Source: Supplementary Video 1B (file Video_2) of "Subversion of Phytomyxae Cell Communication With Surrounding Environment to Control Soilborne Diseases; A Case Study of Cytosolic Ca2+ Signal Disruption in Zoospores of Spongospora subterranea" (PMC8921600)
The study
The authors work on Spongospora subterranea, a soilborne parasite that causes powdery scab of potato. They expose its swimming zoospores to compounds that interfere with calcium signalling (channel blockers, a chelator, a flux inhibitor, a calmodulin antagonist) and examine swimming, chemotaxis, root attachment and root infection.

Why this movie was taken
It is one of three control recordings (1A–C), of zoospores about 10 min after suspension in deionized water with no compound added. Other videos in the set show 5 µM trifluoperazine or 50 µM LaCl3. Single panel, phase-contrast light microscopy at 400×, no fluorescent marker, in a chamber about 0.18 mm deep. Recording was at 59.94 fps; clips for analysis were standardized to 30 s, but this native file has no printed clock. No scale bar; the paper gives zoospores as spherical to ovoid, biflagellate, about 4.8 µm across. No object in the frames is labelled.

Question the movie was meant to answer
How do zoospores move, if at all, in water without any calcium antagonist?

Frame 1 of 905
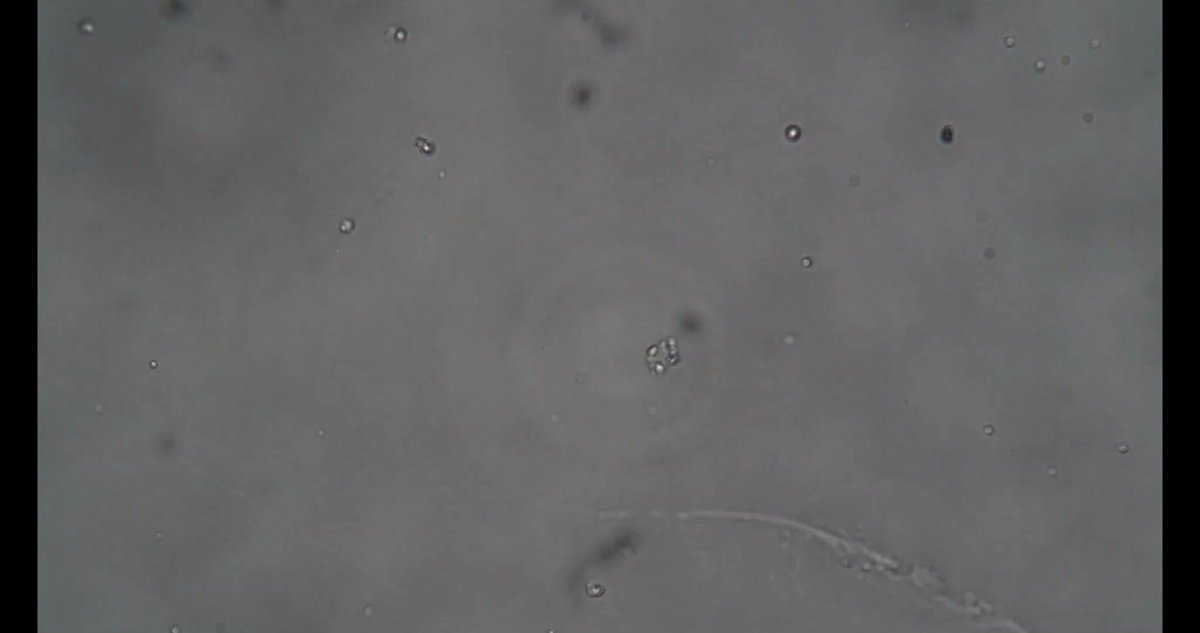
*Spongospora subterranea* zoospores are the parasite's short-lived dispersal stage: wall-less single cells that emerge from resting spores and must reach a potato root on stored energy. Each normally swims with two unequal flagella, whose beating is driven by dynein motors sliding microtubules along the axoneme. In other flagellates, calcium, often acting through calmodulin, changes the beat's waveform and so the cell's steering, which is why the study blocks calcium entry or calmodulin. This recording, probably a control, asks how the cells move in deionized water with that signalling left alone. No calcium was added, so the cells probably rely on internal stores and traces carried over.

At the start, the suspension is sparse and mixed. Several small, round, refractile bodies scattered between the larger particles are the best zoospore candidates, but resting spores, encysted cells and debris could look similar, and no flagella are resolved. The fainter discs probably lie at other depths in the chamber, which is many cell diameters deep. A compact cluster of refractile bodies near the centre could be a sporosorus fragment or clumped cells, and the long strand is probably debris. A single frame cannot show which bodies are swimming; self-propelled cells should separate from passive ones by taking independent paths.

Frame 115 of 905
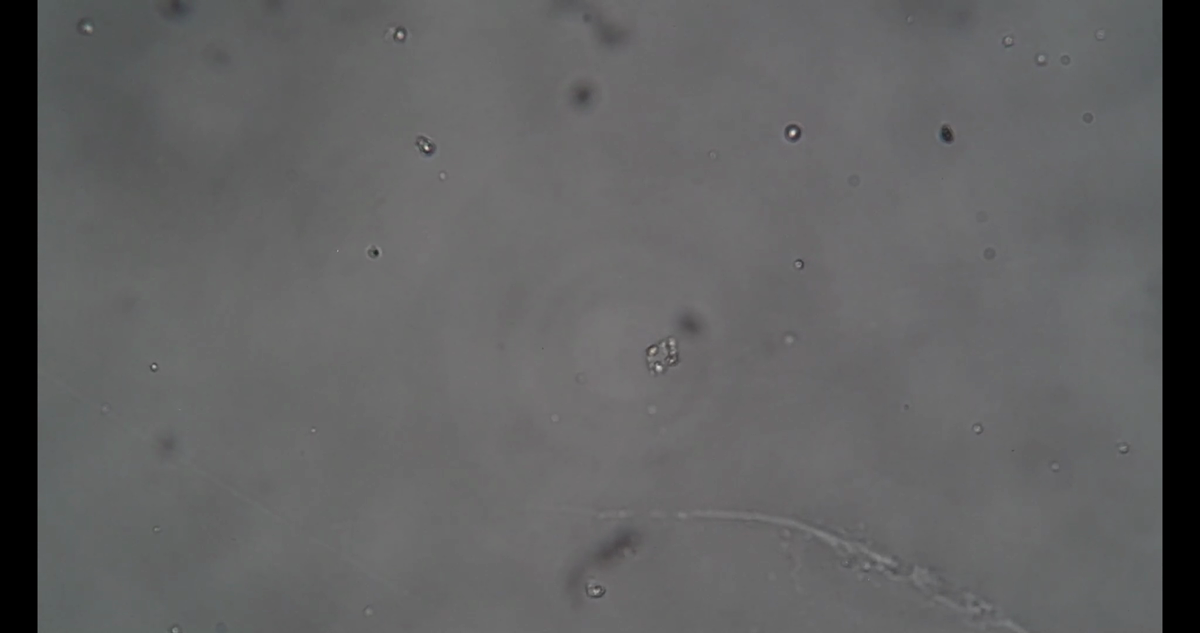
One cell is clearly swimming, which identifies it as a live zoospore. The refractile body left of the central cluster completes nearly two clockwise loops as viewed while its neighbours stay put, so flow cannot be carrying it. Each loop is about five cell diameters wide and takes roughly 57 frames (0.95 s at 59.94 fps), and the heading turns steadily without a pause or reversal. The loops shift by only a cell diameter or two, so almost all this swimming is spent going round. Its shift from bright to dark suggests that it also changes depth or orientation.

Looping requires a persistent turning bias, probably from unequal thrust by its two flagella; a nearby glass surface could also bend the path. Internal calcium may set that waveform asymmetry, as it does in other flagellates [PMC4415241], but nothing here reports calcium.

Most other small bodies only jiggle or shift by less than a cell diameter, as Brownian motion and weak drift might produce. They may be encysted, exhausted or not zoospores; feeble beating remains possible.

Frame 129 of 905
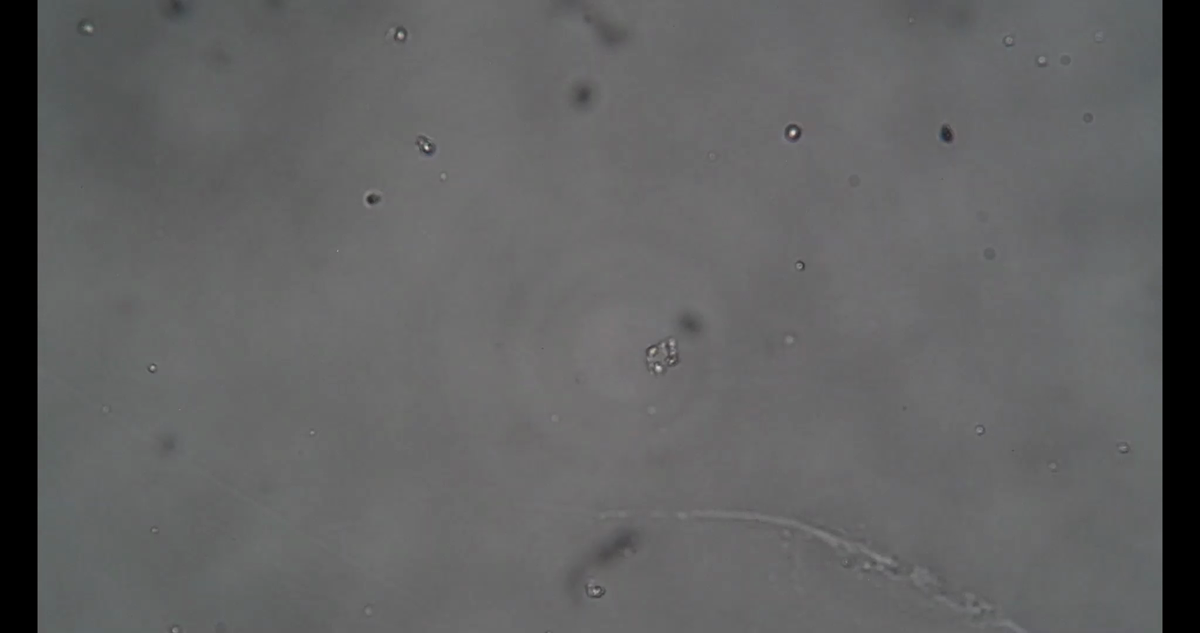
The swimming zoospore keeps turning in one direction: it heads up and left, then straight up, then up and right, a smooth clockwise arc. It travels about four cell diameters and turns through about a quarter circle in 14 frames, as expected for the looping path already seen. At 59.94 fps that is about 0.23 s and roughly 80 µm/s, using the published cell size as a ruler. If the file plays at half that rate, as its match to the study's 30 s clips suggests, the speed is nearer 40 µm/s.

So smooth a curve suggests that both flagella sustain a steady asymmetric beat, rather than the cell tumbling or reorienting abruptly. The image-to-image steps alternate between long and short in a fixed rhythm, because the file's frames are unevenly timed, so they do not show bursts of thrust. The cell stays dark, as if it remains at one depth or tilt through this arc. Neighbouring bodies barely shift, so the arc is the cell's own propulsion, and no second swimmer is evident.

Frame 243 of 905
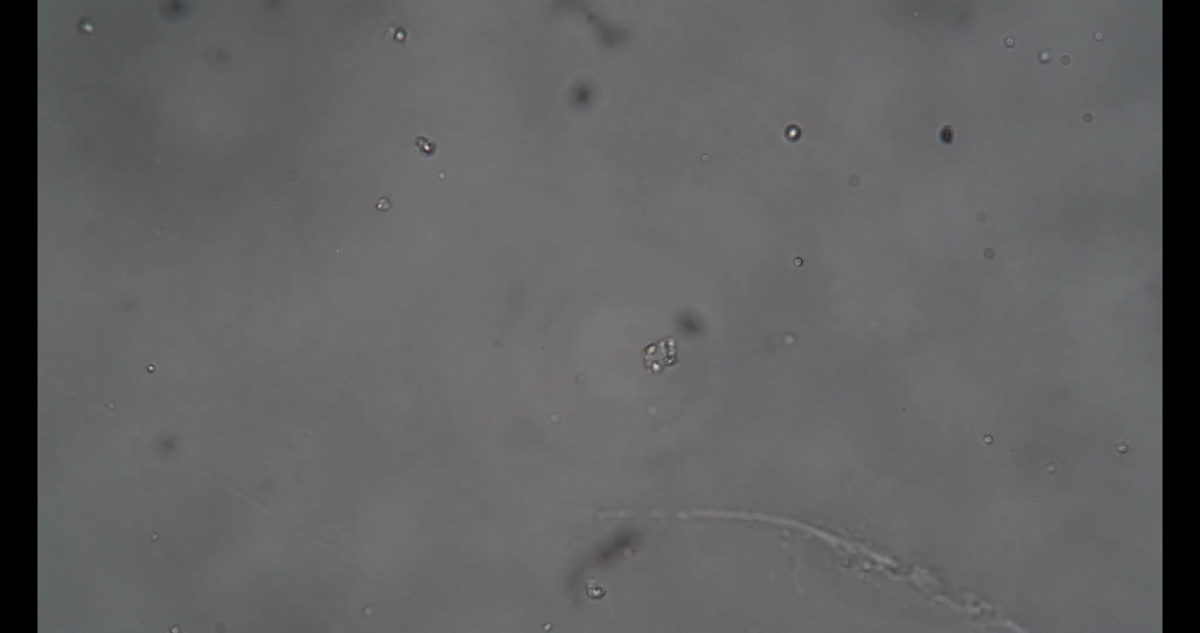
The zoospore holds a stable circular swimming pattern, broken by one brief slowdown. It completes about two clockwise loops, passing from the top to the right side and the bottom and back to the top about every 57 frames, or 0.95 s at 59.94 fps. The loop is about five cell diameters wide and its centre shifts by only about one, so swimming brings almost no net displacement. The average speed is roughly 80 µm/s.

This repeatability suggests a sustained flagellar asymmetry, perhaps reinforced by a nearby surface. Near the top of the first full loop, however, the cell drops to well under half its speed for about 0.15–0.2 s, and at the same time its centre changes from dark to bright. It has probably changed depth or tilt, so part of its motion may be hidden along the line of sight, though a lapse in the beat is also possible. It then resumes at full speed in the same turning direction. No other body lies within about two and a half cell diameters, so contact is not an obvious cause.

One small body toward the far right creeps almost a cell diameter while its nearest similar neighbour hardly moves. That exceeds the Brownian motion expected for a body this size over two seconds, so feeble flagellar beating or local flow is possible.

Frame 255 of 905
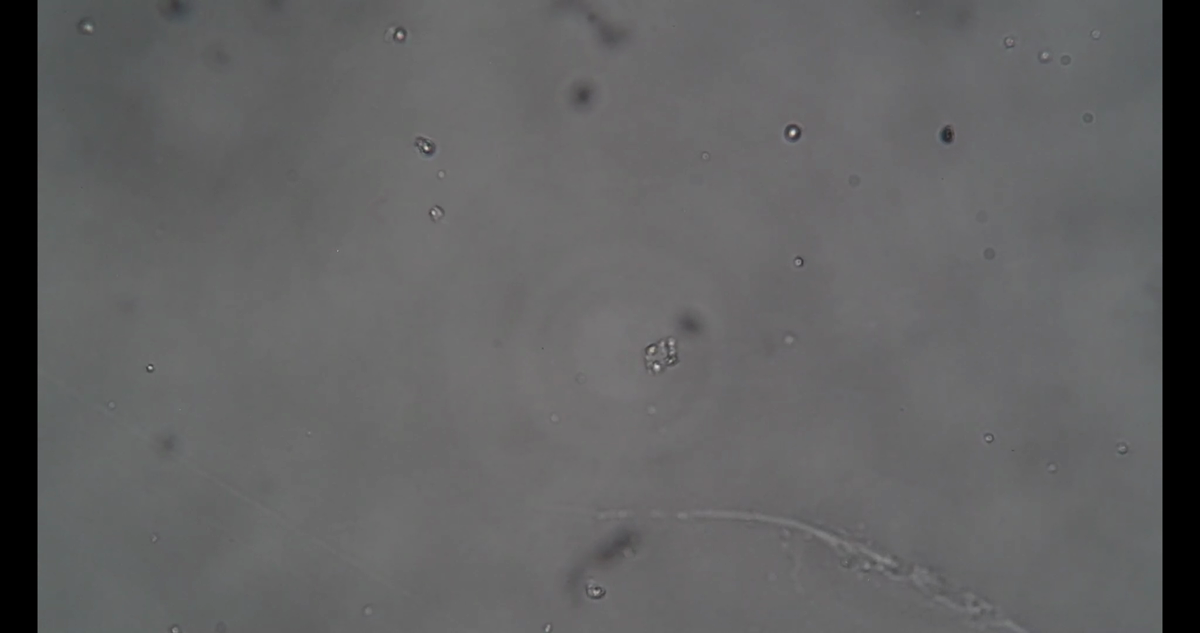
The zoospore starts another loop with the same steering bias. It crosses the top of its circle, travelling right and slightly up, then level, then down and right, clockwise as before. It covers about four cell diameters and turns roughly 80 degrees in 12 frames (0.2 s at 59.94 fps), close to what a 57-frame loop predicts. Speed is about 90 µm/s, with no pause or reversal, so both flagella are probably beating without interruption.

The cell stays visible throughout and ends crisper than it began, which fits the idea that its earlier changes in contrast came from depth or tilt rather than failing thrust.

The two- or three-lobed body just above its path changes its outline slightly without leaving its place. It may be slowly rotating by Brownian motion, or stuck cells may be beating weakly. The bodies across the right side hold position, so flow is negligible there and no second swimmer appears.

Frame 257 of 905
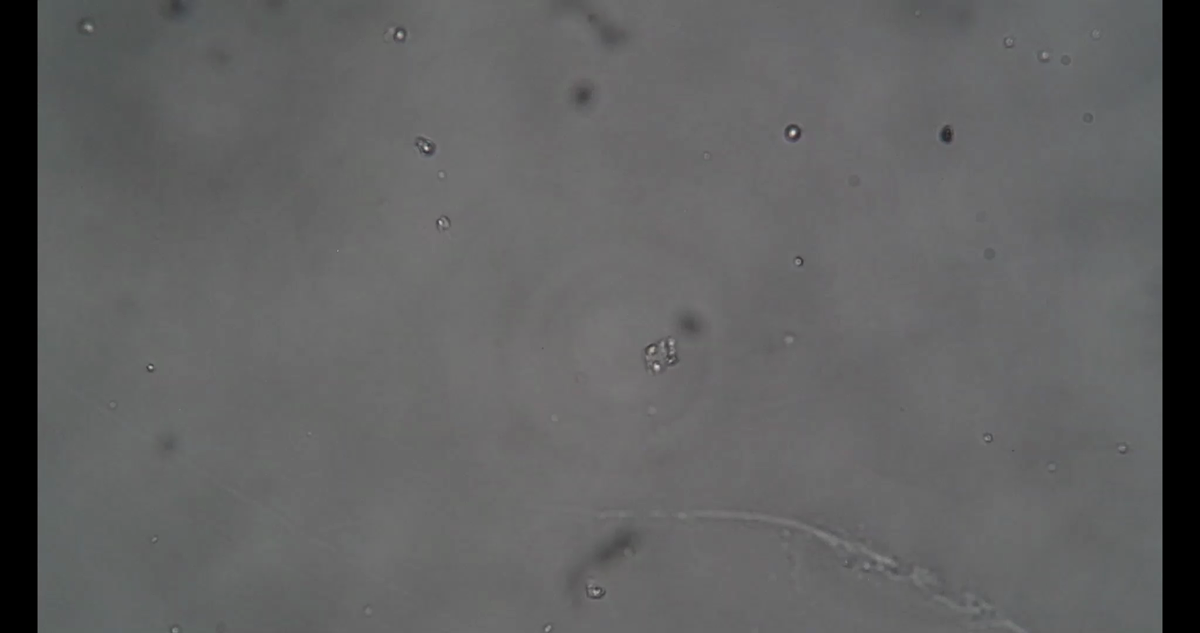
The zoospore is still swimming along the same clockwise loop, now heading steeply down its right-hand side. In two frames (about 33 ms at 59.94 fps) it moves roughly 0.7 of a cell diameter down and slightly right. That is again close to 100 µm/s, so this short step shows no pause, reversal or sudden turn, although it is too brief to measure curvature well.

Even this small step says something about the motor. For a cell this small in water, viscous drag would stop coasting within microseconds, so the flagella must be supplying thrust essentially throughout. Brownian motion would move a body this size only about 0.1 µm in that time, far less than the several micrometres seen. Individual beats remain unresolved.

The small bodies on the right hold their places, so there is still no sign of flow or a second swimmer there.

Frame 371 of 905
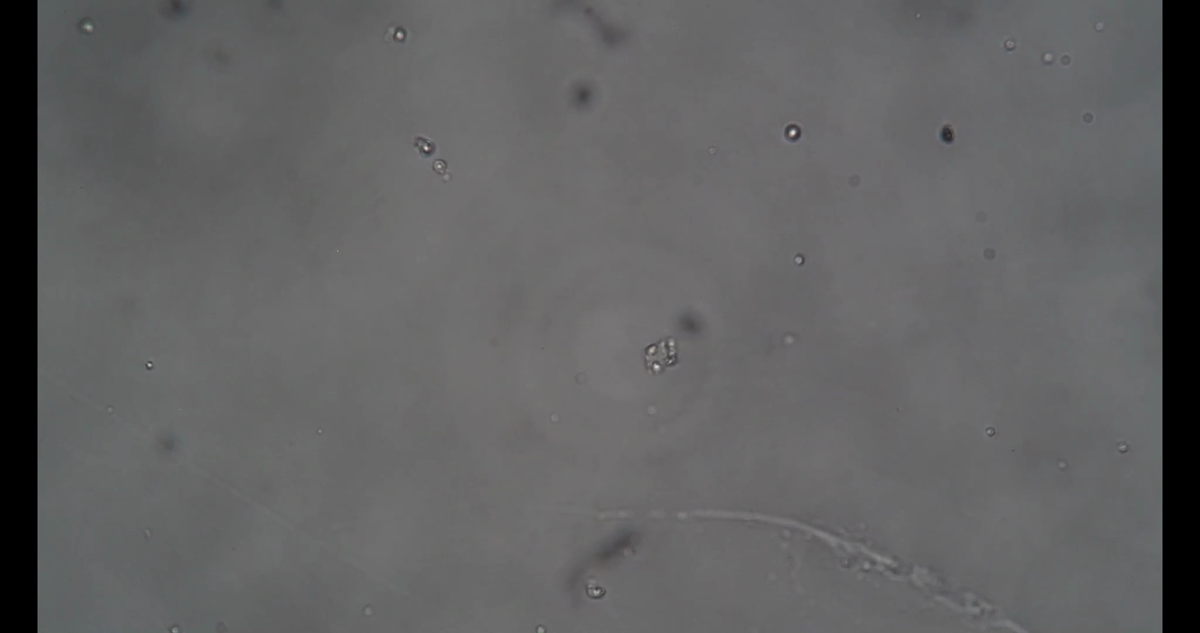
The zoospore keeps circling for most of this 1.9-second interval, then slows sharply and leaves its steady pattern. Its first circuits take about 52 frames each, slightly quicker than before. It darkens along the bottom and lower left on both passes and is bright again near the top. This recurrence suggests that depth or orientation changes with each circuit, as it would on a tilted loop.

In the last 20 frames it comes up the left side and, instead of sweeping across the top, creeps up and to the right at roughly a fifth to a third of its usual speed. It moves into the gap between the lobed body and a tiny, faint body, and ends almost against the tiny one. The path through this stretch is direct, so the slowing is real and not a hidden detour. Most of the creep takes place more than one and a half diameters from the lobed body, centre to centre, so body contact with it cannot be the whole cause. A flagellum touching either neighbour, added drag near a surface or a weaker beat could each explain it. Proximity alone does not show attachment or encystment, and nothing here shows a calcium change.

The other small bodies shift by no more than about a cell diameter, so no second swimmer is evident.

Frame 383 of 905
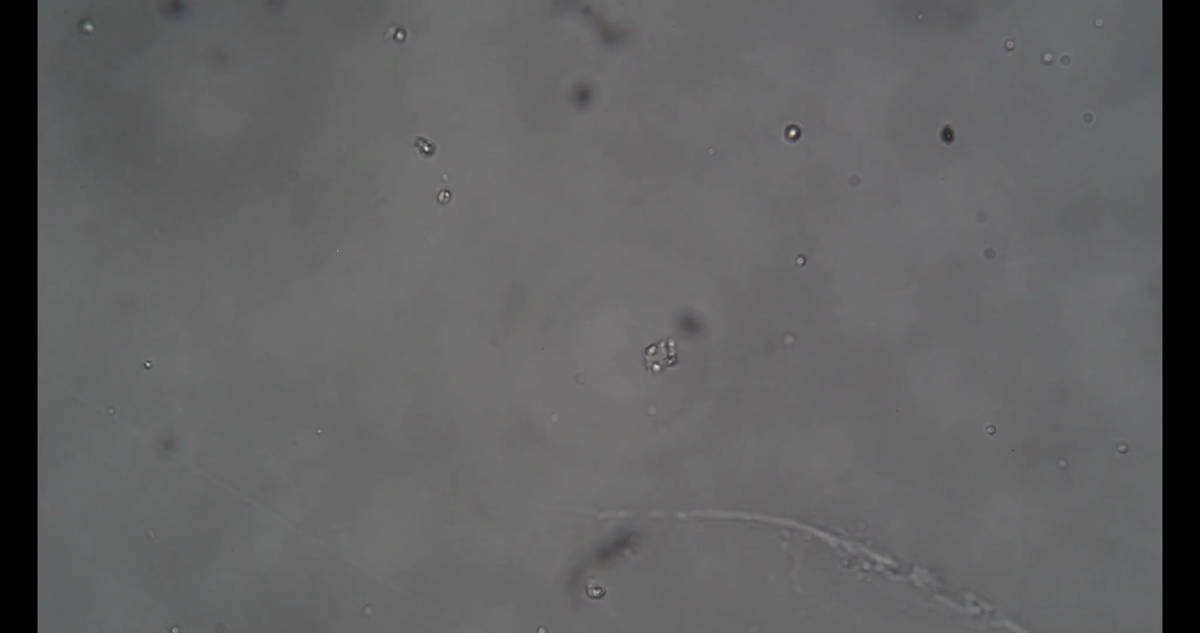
The zoospore is free and still swimming: it leaves the narrow gap beside the lobed body, so the slowdown there was not lasting attachment or the onset of encystment. It heads down and right, then down, then slightly left, keeping its clockwise bias.

It covers about two cell diameters in 12 frames, about 50 µm/s at 59.94 fps, or roughly two-thirds of its earlier speed, while turning about as fast as before. Both flagella therefore probably keep an asymmetric beat while net thrust falls or drag rises, tightening the path.

The zoospore passes straight across the tiny faint body, so that the two images coincide, and the tiny body is still in its place afterward. The two therefore probably lie at slightly different depths, the swimmer passing over or under it, and the swimmer fades during the crossing before becoming crisp and oval, as a change in depth or tilt would produce. Part of its motion may thus be hidden along the line of sight. The tiny body's stillness also rules out local flow as the carrier. The cause of the slowing, including any calcium change, remains unknown.

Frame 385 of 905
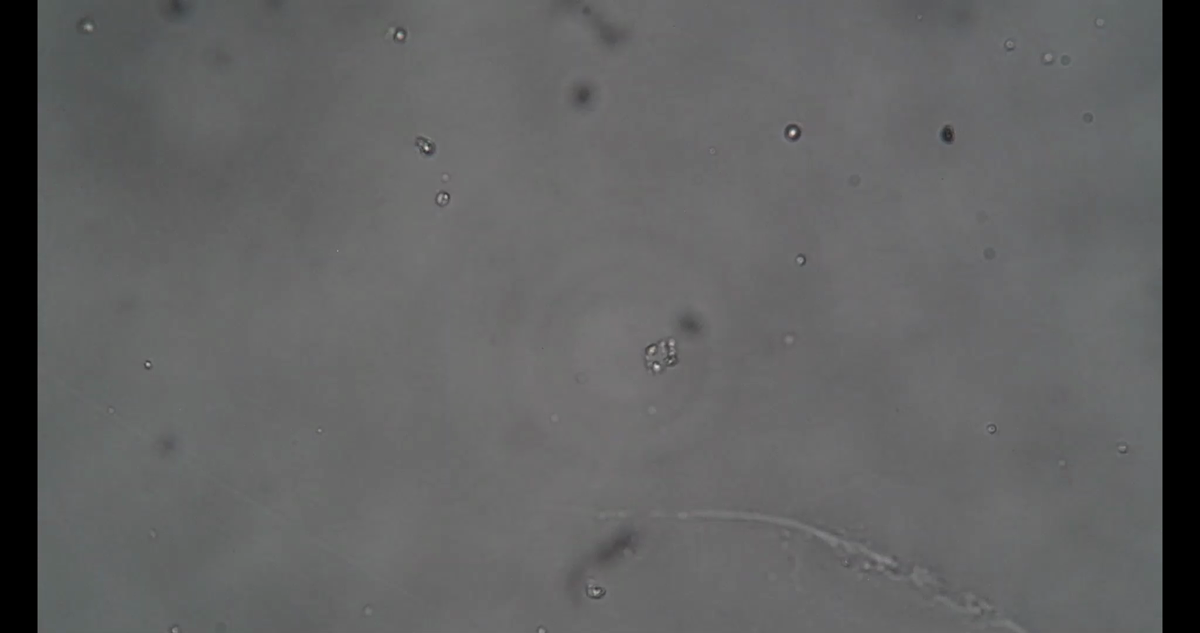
The zoospore moves down and slightly left over these two frames, still in the direction its clockwise turn predicts. It advances only about a fifth of a cell diameter, but these two frames fall on one of the short steps in the file's uneven timing. Allowing for that, its speed is roughly 35–45 µm/s, little below the average over the previous 12 frames, so there is no sign of a further slowdown. It is still swimming at about half its usual speed.

The shift exceeds the 0.1 µm or so expected from Brownian motion, so the flagella are probably still producing thrust. The cell remains crisp, so a large tilt or depth change is a less obvious explanation for its low speed than a weaker beat or added drag. Neither flagella nor calcium can be seen to decide between them.

The bodies on the right hold their places to within about a tenth of a cell diameter, showing no appreciable flow or second swimmer.

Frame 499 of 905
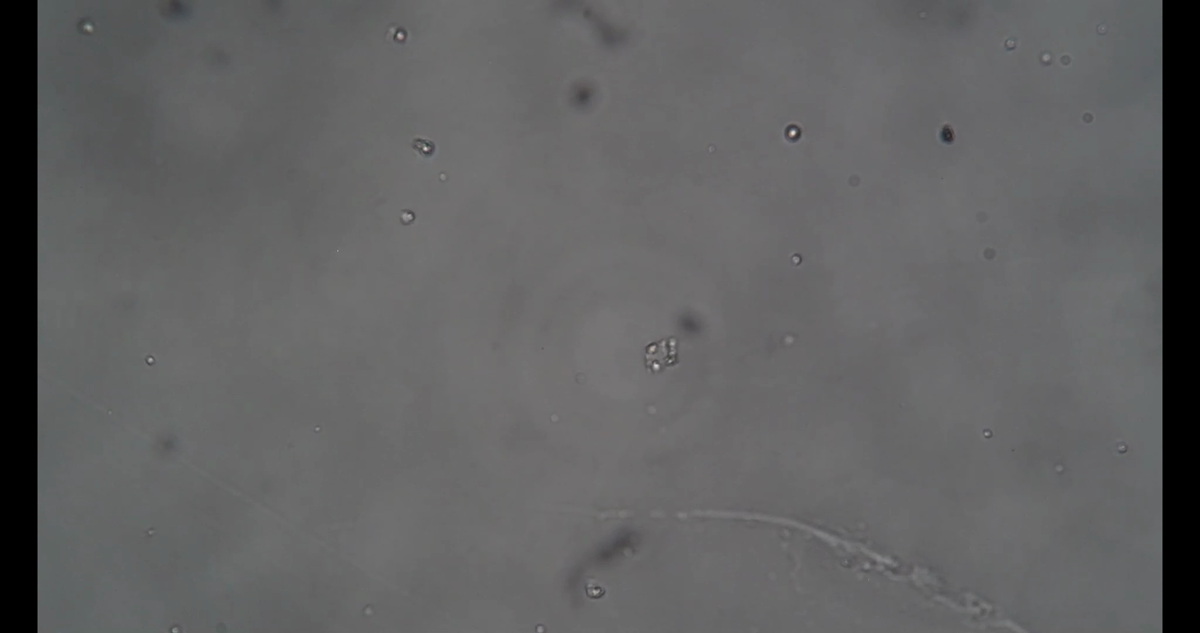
The zoospore has resumed circling, but the first circuit is interrupted by contact with the lobed body. After rounding the bottom and climbing the left side at full speed, it meets the underside of that body and creeps along it for about 0.2 s. It then crosses the tiny faint body, paling as it does so, and slows again just below it for another 0.15 s or so before rounding the bottom. No attachment, encystment or exhaustion follows.

The second circuit differs. The zoospore again brushes the underside of the lobed body, close enough for their outlines to overlap, but passes without stalling, crosses the tiny body and pales there as before. Closeness alone therefore does not stop it. Which part of the cell or flagella touches, and at what depth, may decide the outcome.

Both circuits run clockwise, in about 55 frames and then about 50, close to the earlier 57, and the loops are narrower, about four cell diameters. Away from the slow stretches the cell reaches 75–85 µm/s at 59.94 fps, so thrust and steering asymmetry are preserved. Other small bodies shift by less than a cell diameter in differing directions, showing no shared flow or second swimmer.

